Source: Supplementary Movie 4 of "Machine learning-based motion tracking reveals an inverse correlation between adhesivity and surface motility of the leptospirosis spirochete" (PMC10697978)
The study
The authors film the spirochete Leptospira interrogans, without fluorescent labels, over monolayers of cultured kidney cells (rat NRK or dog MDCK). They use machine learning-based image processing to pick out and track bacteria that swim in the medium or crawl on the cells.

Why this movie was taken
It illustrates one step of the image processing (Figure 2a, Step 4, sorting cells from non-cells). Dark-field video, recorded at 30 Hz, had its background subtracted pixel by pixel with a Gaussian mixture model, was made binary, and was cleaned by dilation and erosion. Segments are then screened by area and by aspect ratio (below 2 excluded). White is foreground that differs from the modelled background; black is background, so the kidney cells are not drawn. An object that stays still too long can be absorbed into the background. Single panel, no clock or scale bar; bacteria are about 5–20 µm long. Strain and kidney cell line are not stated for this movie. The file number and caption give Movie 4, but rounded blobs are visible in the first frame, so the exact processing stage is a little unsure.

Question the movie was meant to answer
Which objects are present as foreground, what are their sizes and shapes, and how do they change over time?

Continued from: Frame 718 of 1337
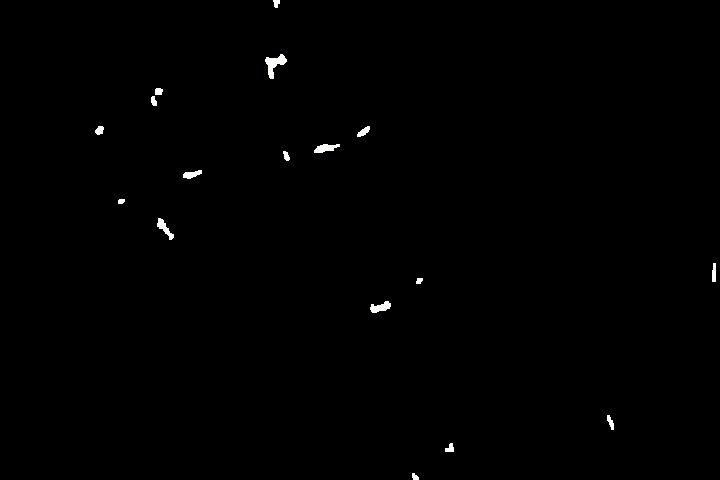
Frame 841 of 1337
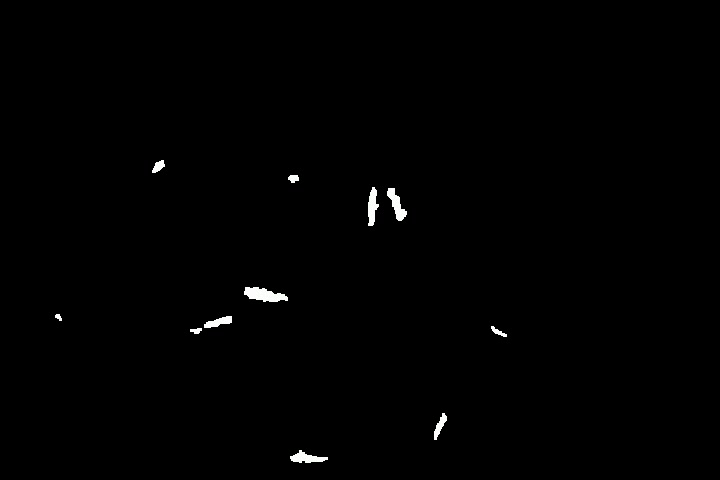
A leptospire that had rested for almost seven seconds sets off again, back along the way it came. Right of centre, the bacterium that had run down and stopped bends, then slides up nearly two body lengths in about 3 s. It crosses a dimmer, blurred body, which makes the bulky mass, and the two then lie as nearly parallel rods. Near the top, another resting bacterium slides one length along its axis and returns within about 1.2 s. Both fit attached cells that release, shift and grip again.

Two others contrast steady gliding with a run that brakes. A broad, dim bacterium below the centre moves leftward along its axis at a nearly constant pace, about three body lengths in 4 s, as crawling could do. The lower-right bacterium travels up and left by about four lengths, mostly in the first 2.7 s. Its outline then splits and rejoins, and it nearly stalls, perhaps through contact or renewed adhesion.

One body from the T slides up and right out of view, so that was contact too. At upper left, a compact blob unfolds into an S, a hook and then an arch, one flexing cell that remains arched after the mask loses it. The two left-hand pivoting bacteria fade in place, showing no departure.

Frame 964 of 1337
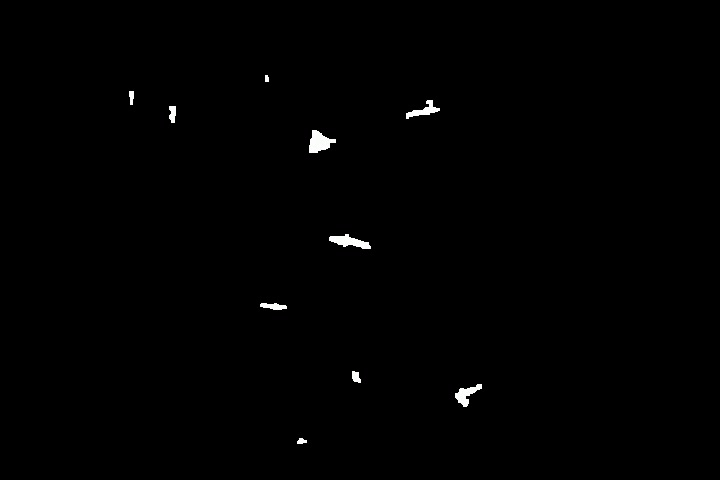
The leptospires now range from sustained runs to stop-and-go movement. The bacterium at right runs up and left along its axis for about five body lengths in 4 s without reversing. It speeds up, slows near the middle, then speeds up again, perhaps as adhesins intermittently resist its flagellar thrust. The cell that had set off right of centre passes its dim neighbour and advances about two and a half lengths, turning steadily from upright to nearly horizontal, steering along a curve rather than pivoting in place.

Near the top, a diagonal bacterium shifts about one length down its axis, holds for over a second, then shifts back and holds again, and a neighbour makes a similar slide, supporting grip and release. The triangle that appears beside that neighbour is a separate compact, bright body, perhaps a cell pivoting on one end. At upper left, one bacterium creeps nearly two lengths upward while another mostly flexes in place.

Below the centre, two bacteria slide past each other side by side in opposite directions, touch end to end as a double-length body, then separate. The mask drops them for about a second because their merged outline exceeds the size screen. Their opposite motion again rules out a shared current.

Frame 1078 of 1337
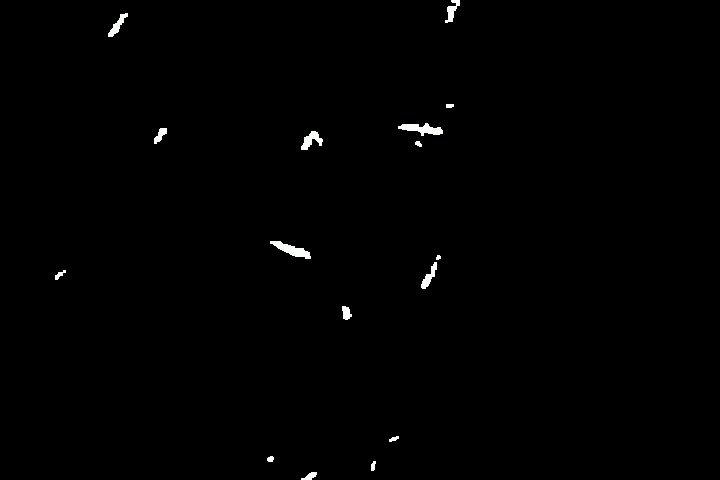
The central leptospire now brakes and reverses. It runs left for about two body lengths, mostly in the first 1.3 s, nearly stops as it bows into an arc, then backs almost one length along a similar path without a U-turn. Switched rotation of its end flagella probably swapped the leading end.

In contrast, a bacterium at upper right runs left at a steady two lengths per second for about 1.9 s, as swimming or fast crawling would allow. Below it, a branched body comes apart, so it was touching cells: one stays nearly upright and creeps about one length upward, while the other slides up and right about two lengths, steepening as it goes. The lower-right bacterium meanwhile leaves across the bottom edge.

Two cells look held. One enters at upper left and then barely moves for 1.3 s, probably newly attached. Near the top, the compact body that had looked triangular keeps swinging round almost the same spot, sometimes a short bright point and sometimes hooked. A bacterium tethered near one end and tilting toward the viewer would look like this, though that is a guess.

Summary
Leptospira interrogans moves by rotating a periplasmic flagellum at each end, which rolls and bends the helical body. In other work, this drives swimming in liquid and, with adhesins gripping, crawling on cells, sometimes with frequent reversals (PMC7419657). Here, from about 3 s, scattered bacteria rested, crept or ran along their long axes in different directions, which favours self-propulsion over a current. The unprocessed recording of the same field shows that many broad or branched outlines contain single slender cells, dim out-of-focus bodies or brief contacts. One cell ran, reversed, ran on, stopped, curled into a hook, straightened and left in a new direction (3–10 s). Reversals without U-turns recurred at about 4–5, 10–14 and 32–36 s, probably through switched flagellar rotation. Several resting bacteria shifted one to two body lengths along their axis and rested again, some returning to their old place. Others bent or pivoted with little travel (20–24 s). A long steady run covered about six body lengths in 4 s (16–20 s), then braked. The monolayer is not drawn, so attachment and crawling are inferred.

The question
Mostly answered by comparison with the unprocessed recording and the stage before sorting. The foreground contains slender rods, mostly single leptospires; bent, hooked or branched bodies; bulky patches; and specks. Segments number about 30 at frame 100, 20 at frames 199, 340 and 472, and 16 at frame 1078. That decline is not a count of lost bacteria. Sorting keeps about 93% of the previous stage's segments. It removes the smallest specks and every object above roughly 1,000 square image pixels, but about a third of retained segments still have an aspect ratio below 2. Three errors matter biologically. Resting bacteria blend into the background and vanish; one remained visible from about 10 s to the end after its outline was lost. Places just vacated can appear as rods: the upper arm of the Y at frame 340 contains no cell, yet is marked in the tracking movie. Crossing bacteria can merge into an outline too large to keep, so moving cells briefly disappear (frames 157–169, 388–397, 427–436 and 859–889). Shape changes come from flexing (frame 229, the C at frame 340), contact, overlap and these errors.

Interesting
First, some bacteria alternated between neighbouring positions. One near the top rested for seven seconds, then repeatedly slid about one body length or less along its axis and back, from about 7 to 31 s; another rested for ten seconds before doing the same. Their identity is clear in the unprocessed recording. Adhesin grip and release with flagellar reversal could explain it, and repeated sampling of a small patch of host surface is a possible use, but both are guesses. Comparing rest lengths between adhesin mutants and wild type, over cells and bare glass, would test this.

Second, a running cell stopped, curled, straightened and left in another direction (6.5–9 s). This could be a way to turn when one part is gripped. The shape change is well supported; the cause is not. Higher-magnification imaging of both ends would help.

Third, detected bacteria were concentrated in the central band and sparse on the right. The right side of the unprocessed field is more than twice as bright, so faint bacteria are harder to detect there, and a real difference in attachment cannot be inferred. Fluorescent bacteria over labelled kidney cells would separate these explanations.

